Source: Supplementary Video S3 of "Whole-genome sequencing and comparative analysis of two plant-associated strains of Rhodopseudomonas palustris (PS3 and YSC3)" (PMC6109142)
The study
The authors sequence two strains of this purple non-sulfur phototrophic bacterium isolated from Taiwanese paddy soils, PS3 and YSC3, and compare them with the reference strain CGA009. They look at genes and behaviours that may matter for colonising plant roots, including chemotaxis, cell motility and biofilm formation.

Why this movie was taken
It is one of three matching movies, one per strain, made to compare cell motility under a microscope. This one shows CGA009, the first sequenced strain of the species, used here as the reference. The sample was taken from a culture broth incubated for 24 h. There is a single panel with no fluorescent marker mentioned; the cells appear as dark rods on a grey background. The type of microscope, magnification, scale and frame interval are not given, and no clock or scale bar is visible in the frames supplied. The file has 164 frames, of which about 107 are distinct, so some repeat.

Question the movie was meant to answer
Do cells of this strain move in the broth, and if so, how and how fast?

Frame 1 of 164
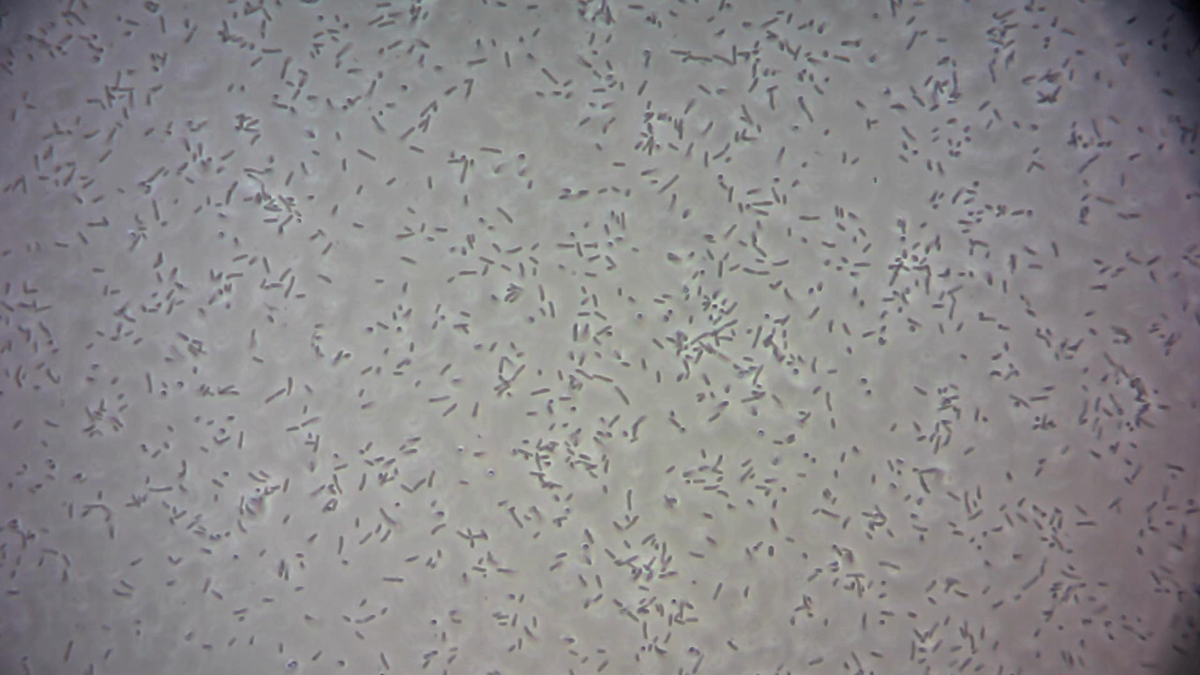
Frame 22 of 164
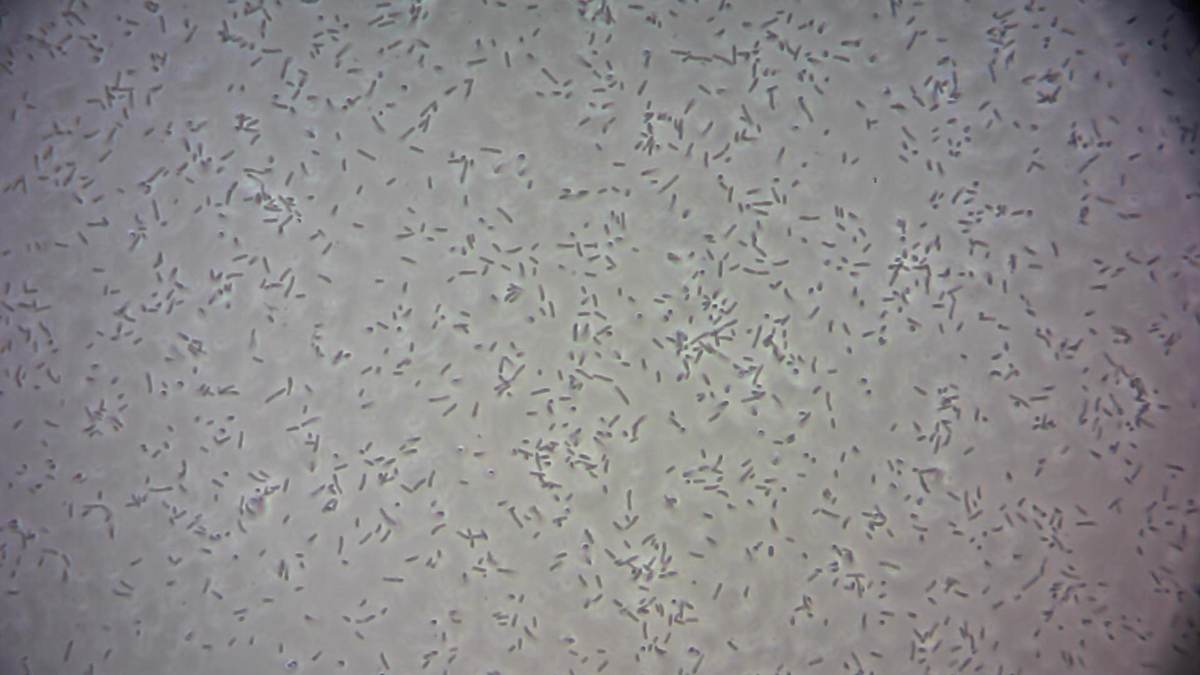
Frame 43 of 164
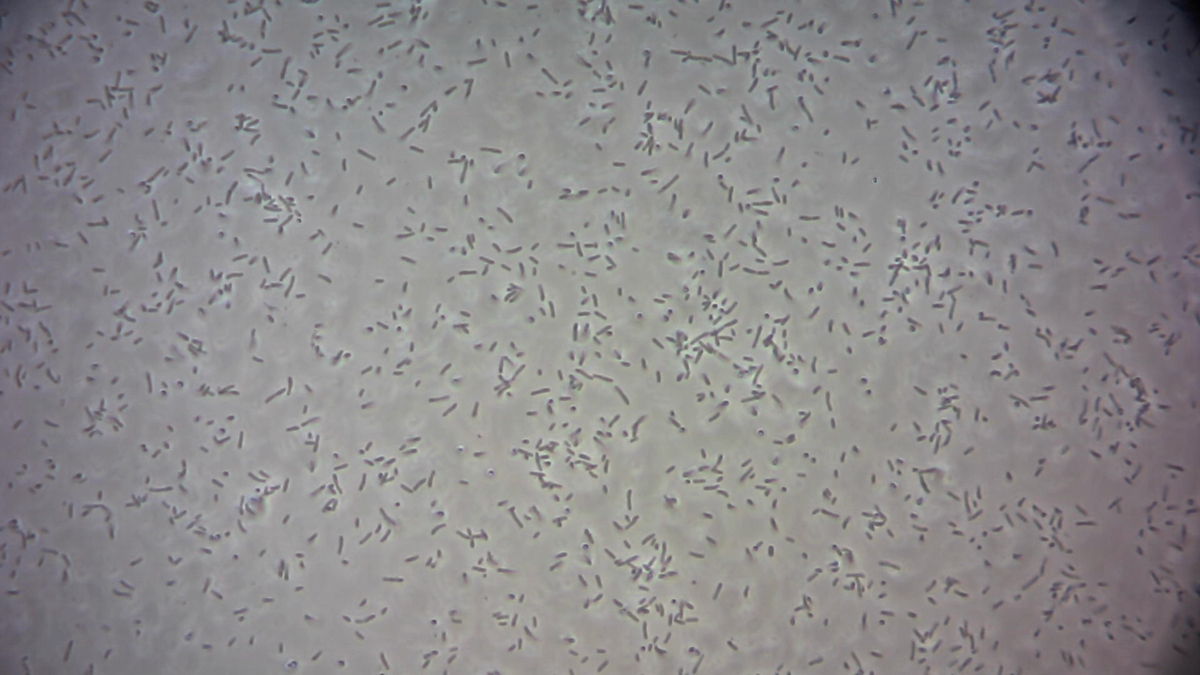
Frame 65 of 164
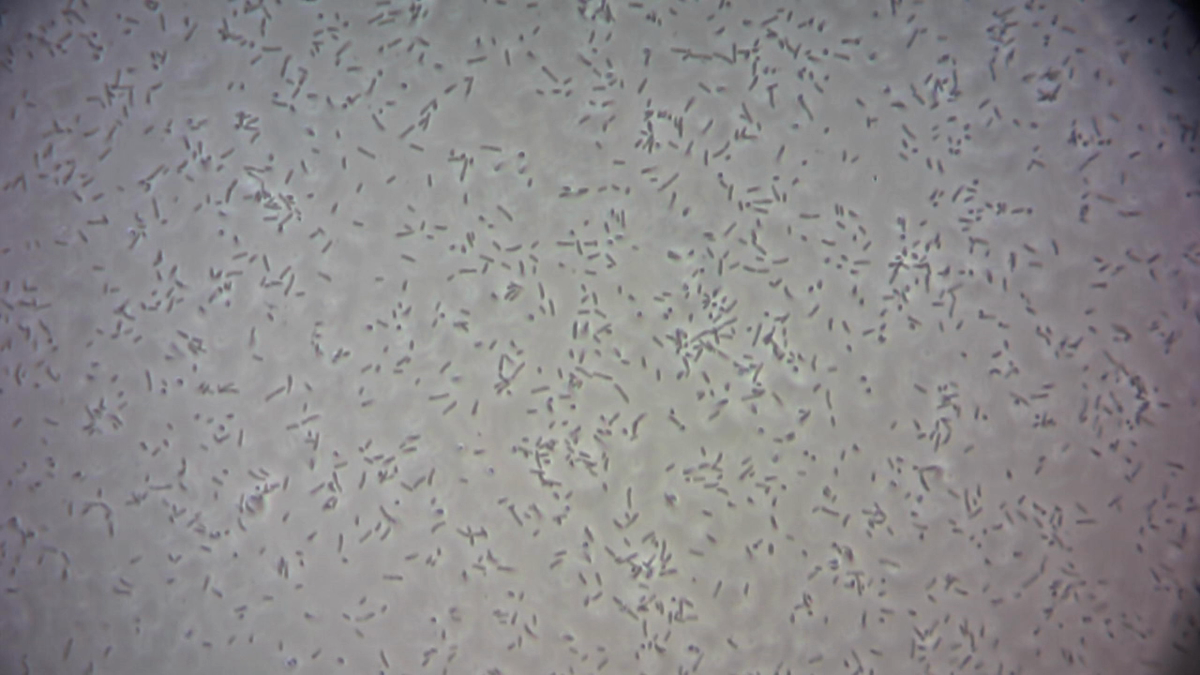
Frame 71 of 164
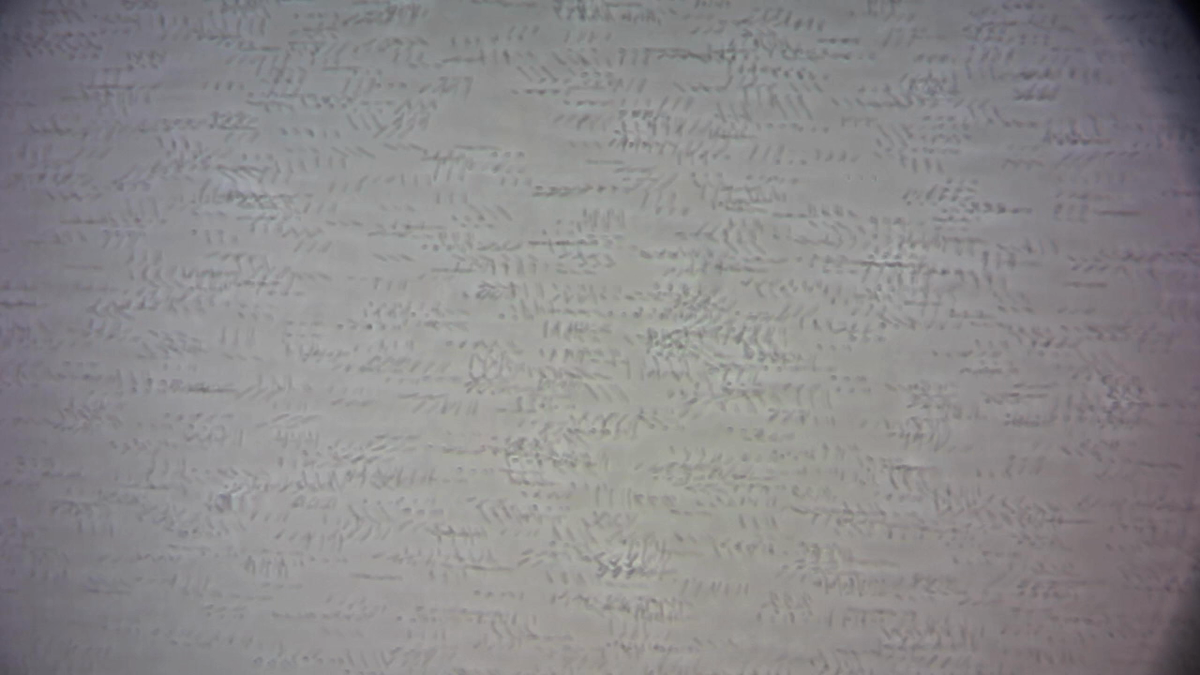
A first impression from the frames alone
CGA009 cells lack swimming and also lack nearly all the Brownian jiggle expected of free cells. Seen: before the slide moves, nearly every rod holds both place and angle. My notes record swimming and jiggling over a similar run in the matching PS3 and YSC3 movies. Established: a suspended micrometre-sized rod turns and wanders by Brownian motion even when its flagella are idle, so missing motors alone would not give this stillness. Inference: the cells are held by the surface (adhesin, matrix or close contact) or pinned in a very thin or drying film. The strain contrast may therefore be a contrast in adhesion or mounting and not in swimming ability. Scoring the movie as 'non-motile' would mix these up.

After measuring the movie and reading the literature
The "immobile" bacteria look held in place
In the video used to call strain CGA009 almost immobile, 894 of 974 outlined cells or cell parts stayed within 0.2 pixels, stiller than free cells should be, and most kept their pattern when the slide moved; they appear held on the glass or in a film, so the clip cannot show whether free cells of this strain swim.

What cannot be tested comes first. There is one clip per strain, no scale, mount description, killed cells or mutants. The cause of the stillness is therefore inferred, and the true jiggle amplitude is not calibrated: 33% of CGA009 cell pixels do not change at all between distinct frames, against 15-18% in the other two movies, so video compression may hide some motion.

The stillness itself is seen. In frames 1-47, 894 of 974 outlined cells or cell parts stay below 0.2 px RMS; two other thresholds give 1000 of 1078 and 889 of 1036. Rod angles vary by a median of 0.76 degrees. Added shifts were recovered at roughly the right size. The exceptions count too: 24-49 tracks exceed 0.6 px, 34 of the 974 were untrackable, about a dozen spots change, and one faint object is found ~24 px away by frame 47. The footage is therefore live.

A free rod should wander and turn even with idle flagella (established knowledge). When the slide moves ~498 px, 442 of 540 cells reappear within 2 px of the expected place; refitting from wrong starting offsets gives at most 5.6%. A simpler alignment reached only 43%, and 86 cells were not recovered. These cells share a support. Glass or a gelled film would both do this.

In the other movies 15% (PS3) and 13% (YSC3) of pixels vary, against 0.06%. Yet 122 of 445 PS3 blobs and 237 of 519 YSC3 blobs also stay below 0.3 px, against 1016 of 1078 in CGA009. Stillness is shared in part and near-complete in this CGA009 clip. The first reader's description of swimming and jiggling in the other strains is right for many cells, not for all.

I favour attachment to glass (about 65%), because some objects still move in the clip and because the source shows about three times more CGA009 biofilm (Fig. S3), in a different assay. Against a single polar tether, 106 of 108 end-on blobs are as still as flat rods. A film is a serious rival (about 25%).

The source calls CGA009 'almost immobile' beside flagella-related gene counts, and in the passages read does not raise attachment. Confined motion of adhering bacteria is known (PMC5491521). What remains is a caution: this clip records held cells. It neither shows that CGA009 can swim nor that it cannot; few free swimmers are visible. Imaging unattached cells in deep passivated chambers would decide.

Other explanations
1. Thin, drying or gelled film, a mount effect (about 25%). For: even end-on cells are still (106/108); one preparation; no mount described. The slide move does not argue against it. Against: one object moves ~24 px and a few others change, so the whole film is not gelled.
2. Compression or temporal filtering hiding real jiggle (about 5%). For: 33% of cell pixels exactly unchanged against 15-18% in the other movies; duplicate frames; comb ghosts in the slide move. Against: movers survive in the same clip and PS3 and YSC3 show abundant motion. It cannot explain a pattern kept through the slide move.
3. Freely suspended cells that only lack motors (about 3%). Against: no Brownian wander or turning; pattern kept.
4. Dead or aged cells stuck to glass (about 2% as sole cause). No viability data; overlaps with attachment.
Attachment and poor swimming do not exclude each other.

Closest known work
Nearest for the phenomenon: PMC5491521 (opened): bacteria adhering to surfaces show only confined nanometre Brownian motion through multiple tethers. Same principle; differs in species and in having calibrated measurements and force data.
Nearest for the material: PMC6109142 (source, opened): same clip called 'almost immobile', higher CGA009 biofilm reported elsewhere.
Left as new: only the count showing that this clip records held cells, so that it is a poor test of swimming.
PMC4472842, PMC7889516 and PMC10190428 were opened by keyword only; the passages returned give no CGA009 motility. The source's reference 51 on upp and R. palustris biofilm was not found in my searches and not read.

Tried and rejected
Frozen still image: rejected, movers present. Whole-field drift: at most 0.05 px in frames 1-47. Contrast as sole cause of the strain difference: in the same contrast band (40-80) medians are 0.079, 0.299, 0.235 px; swimmers passing by may still inflate PS3 and YSC3. Slide-move match as a fitting artefact: refitting the distortion from wrong offsets gives at most 5.6%, against 442/540 (82%); the simpler affine fit gave 43%. 'All PS3 and YSC3 cells move': rejected, 122/445 and 237/519 are below 0.3 px. My earlier 43% and 62% used only trackable elongated rods and overstate the still share. Tethering by one pole alone: disfavoured by still end-on blobs, not excluded.

